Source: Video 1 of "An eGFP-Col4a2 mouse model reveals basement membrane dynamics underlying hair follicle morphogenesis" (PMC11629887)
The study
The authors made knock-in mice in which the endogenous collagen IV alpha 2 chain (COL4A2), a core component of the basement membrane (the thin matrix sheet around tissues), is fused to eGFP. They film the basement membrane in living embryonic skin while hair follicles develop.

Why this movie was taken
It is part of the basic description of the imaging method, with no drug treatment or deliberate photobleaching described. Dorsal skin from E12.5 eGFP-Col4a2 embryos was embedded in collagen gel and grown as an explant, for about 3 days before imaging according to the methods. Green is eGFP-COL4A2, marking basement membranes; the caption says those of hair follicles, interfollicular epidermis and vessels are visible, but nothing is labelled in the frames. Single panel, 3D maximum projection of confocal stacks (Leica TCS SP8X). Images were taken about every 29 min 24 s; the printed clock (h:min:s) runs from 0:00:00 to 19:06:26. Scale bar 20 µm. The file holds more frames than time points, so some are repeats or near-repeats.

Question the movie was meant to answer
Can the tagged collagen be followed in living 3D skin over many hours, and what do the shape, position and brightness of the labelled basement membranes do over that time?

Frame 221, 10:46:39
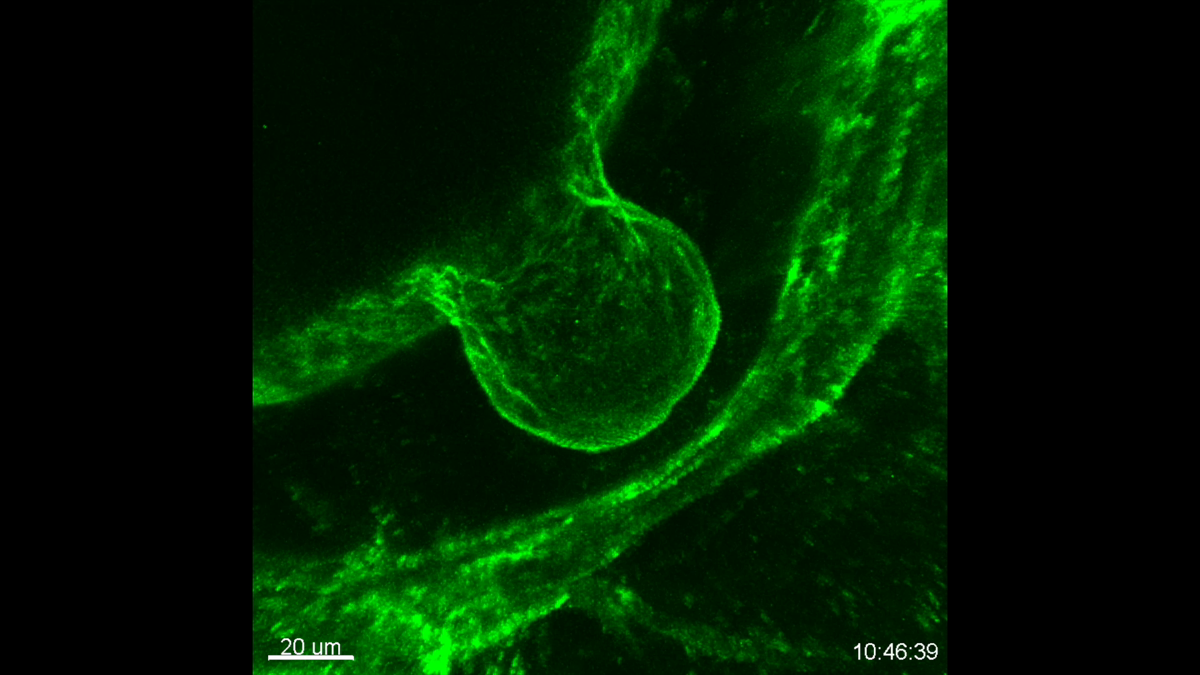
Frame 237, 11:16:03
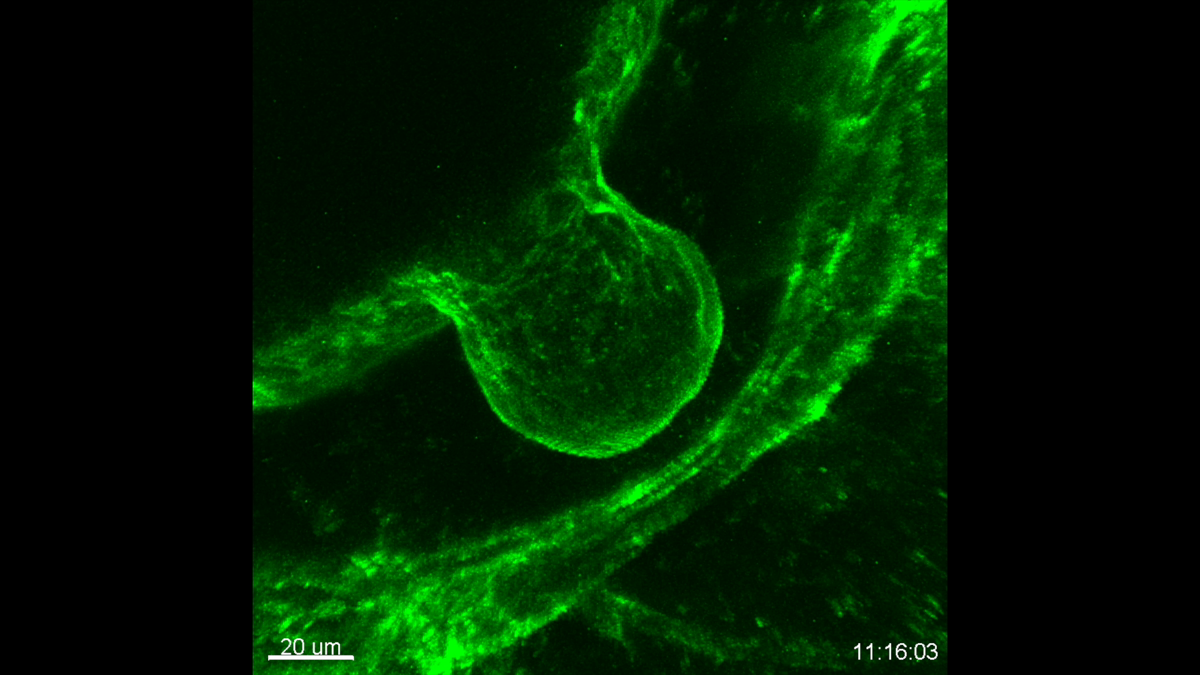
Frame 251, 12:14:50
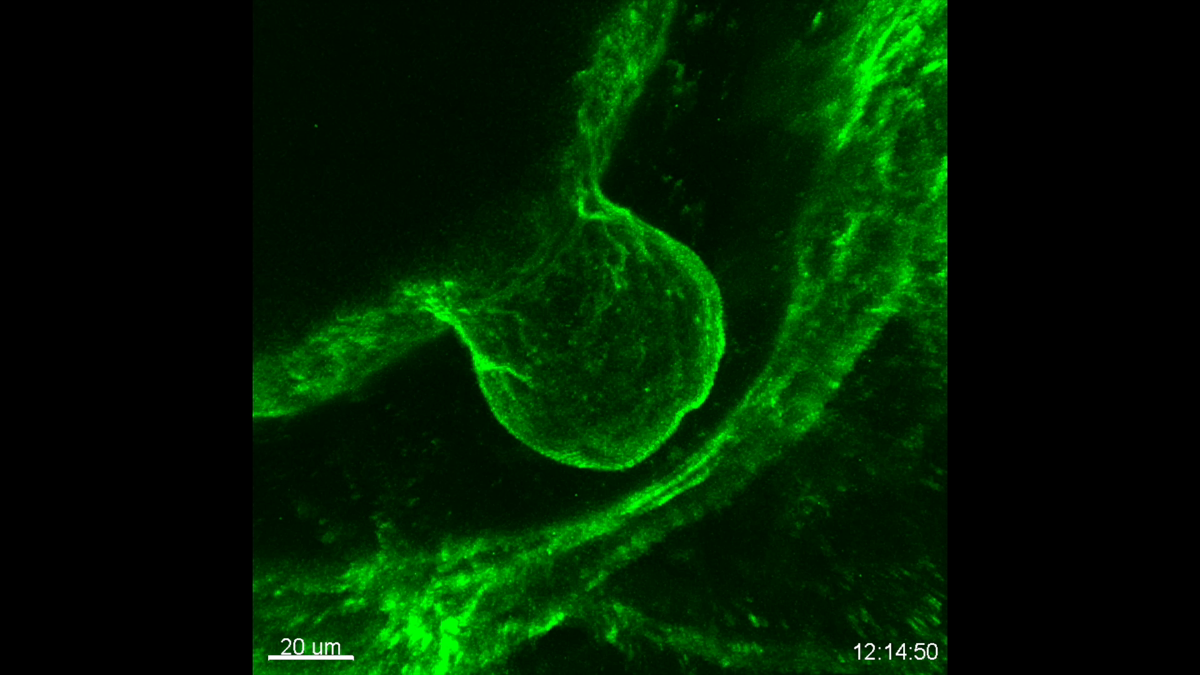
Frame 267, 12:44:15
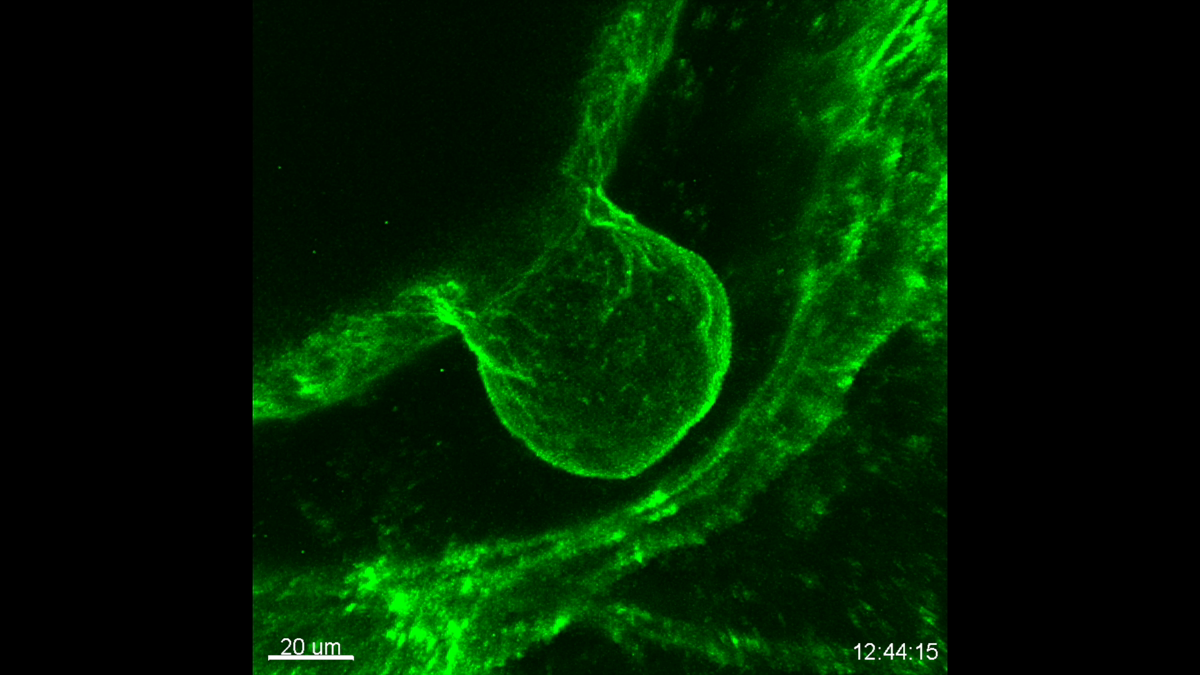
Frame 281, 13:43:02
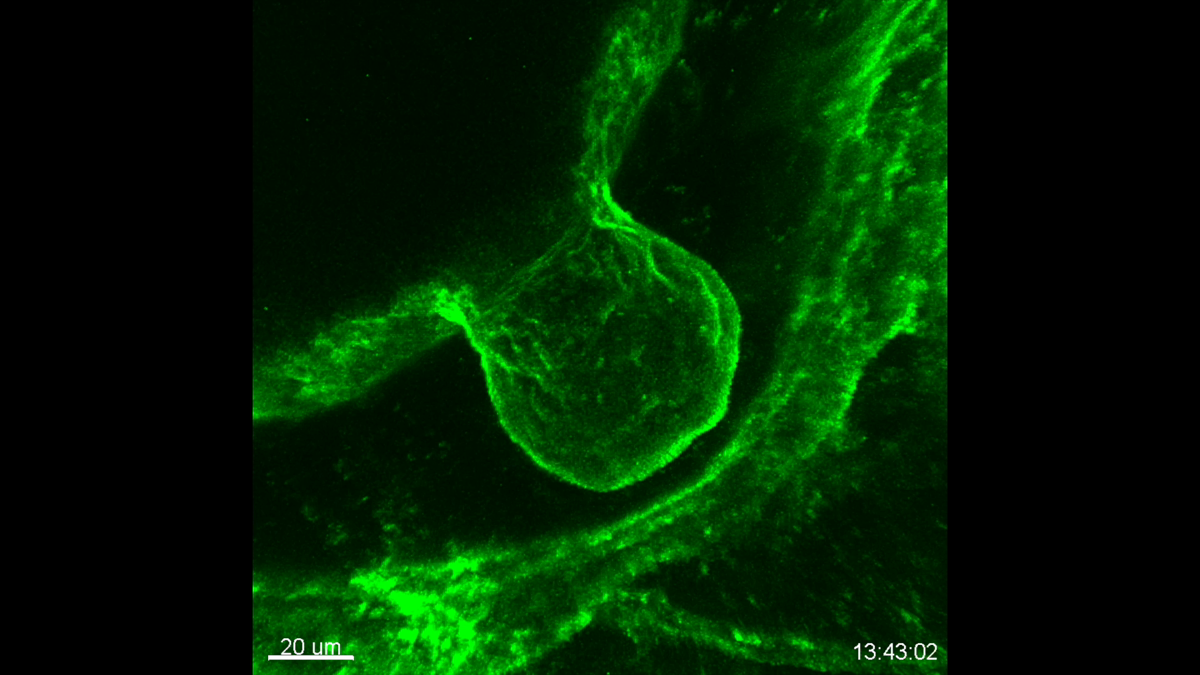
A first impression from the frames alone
Drawstring pattern: the neck narrows while folds run lengthwise from its corners and a straight line of collagen IV joins them. Frames: early on, a strand edges the dark oval, then breaks up by 4:54. From about 12:15 a straight edge again joins the two corners and stays to the end, while the measured corner spacing falls from about 52-54 to 45 µm. Over the same period strands fan from both corners into the bud, running from neck toward tip. Inference: shrinking the circumference of a slack sheet should gather it into lengthwise pleats, as in a drawstring bag, so the strand direction fits active or passive hoop compression at the neck better than random folding. Tension-aligned collagen IV fibres or rotation of the tissue would look similar. The background does not mention neck constriction.

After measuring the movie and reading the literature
Follicle neck narrows; matching pleats are not shown
In one filmed mouse hair bud the neck became about 15% narrower in the image while the collagen ring around it turned into an edge-on line, but creases below the ring were there from the start and did not become more numerous as the neck narrowed.

The finding holds that a growing hair bud tightens at its neck like a drawstring bag, gathering its collagen IV sheet into lengthwise pleats while a straight collagen line spans the neck. The decisive tests, 3D neck circumference and a contractility block, cannot be run on these files, and most strand tests that could be run came out against it.

The narrowing is there in this one follicle, in projection. The distance between the outer neck notches stays at about 52-55 um for nine hours, with a slight decline, then falls from 51.8 um (frame 211) to 44.0 um (frame 391), while the bud does not shrink. The reader's numbers reproduce. Against a simple steady constriction, the bright ring itself, read by hand, shortens mainly over frames 181-301, while its line is still resolving, and then levels off. Late narrowing therefore belongs to a waist some micrometres below the ring.

The line is real but is not a new cable. Early on it is the near rim of an open oval mouth, which closes into a line as the view becomes side-on. Fig. 1J shows this same follicle and marks a ring-like accumulation of collagen IV at the neck. Tilt about the corner axis should leave corner spacing unchanged, so tilt alone fits the later fall less well, but another rotation cannot be excluded.

The pleats are the weak part. A fan of strands leaves the left corner in the first three hours, before narrowing. Below the ring the strand count does not rise and falls slightly late; lengthwise alignment is weak, has no late trend, and its whole-movie rise is matched by a far control band. Contrast does rise, and shares a trend with neck width, but does not follow it from step to step. Folds cannot be told from bundles in a maximum projection.

No other movie repeats the full pattern (0 of 4). Video 3 has a ring of unchanged width with strands late on; Videos 2 and 4 are single sections with slight, uncertain narrowing; Video 5 lacks the neck. Fig. S3 shows a similar ring and strands in other follicles.

The source reports the ring and the thick, slow-turnover, non-expanding neck region. Progressive constriction of the placode neck, with a contractile fibroblast ring, is published (PMC10866703).

I conclude that the narrowing is probably real and of a known kind, the line is the reported ring seen edge-on, and drawstring pleating is not supported (about 10%). What is left is a rise in strand contrast in one follicle, of untested cause.

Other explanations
(a) Drawstring: hoop shortening gathers the sheet into pleats. For: neck narrows, strands lie on the bud side of the ring, contrast rises over the same hours and goes with width as a shared trend (rho -0.72). Against: strands precede narrowing, count falls slightly, alignment is weak and not specific to the neck, no step-to-step coupling; Video 3 has late strands without narrowing. About 10%.
(b) Tilt or rotation only, with no real constriction. For: tilt clearly occurs; the hand-read ring chord drops mostly while the line resolves (frames 181-301), and then stops. Against: the visible tilt should preserve the long axis, notch width keeps falling to frame 391, and the bud does not narrow. About 20%.
(c) Bundles aligned by lengthwise tension as the bud elongates. For: the tip expands about 30% in 7 h while the upper stalk does not. Against: weak alignment, tension not measured. About 10%.
Display scaling or bleaching cannot produce the distance changes; contrast could change with focus or projection overlap.

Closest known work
Nearest: PMC10866703 (opened, passages read; Villeneuve et al. 2024). Live E15.5 placodes show in-plane contraction at, and 'progressive constriction of', the placode neck; a fibroblast ring generates centripetal contractile force. Same: neck narrowing during budding. Different: cell flows rather than collagen IV geometry; no pleats in the passages read. Left as new: only that collagen IV strands below the ring gain contrast while the neck narrows, in one follicle, cause unknown.
PMC11629887 (source, opened): neck ring, thick and slowly renewed collagen IV. Different: no neck width over time, no strands described.
PMC10557719 (opened, passages read): live mTurq2-COL4A1 membrane deforms during follicle budding. Different: no neck pleats in the passages read.
PMC10335704 (abstract only, not opened): basement membrane constricts the fly egg chamber and affects cell migration; different tissue.

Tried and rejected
Watershed neck width, row-wise minimum width and notch search in fixed windows slipped onto the bud edge or leaked into the epidermis in many frames; the neck widths reported are from a check, whose landmark overlays were checked by eye in 10 of 40 frames. An apparent strong switch of strand direction in a check (about -0.4 to +0.2) and on the right half in a check (-0.19 to +0.24) was rejected: the box moved or the tilted ring crossed it; with the ring as reference there is no trend in frames 211-391. That reference rests on hand-read anchors at nine frames, interpolated. A check failed with an error. Literature search was short (four queries). No tool calls remained for this revision.

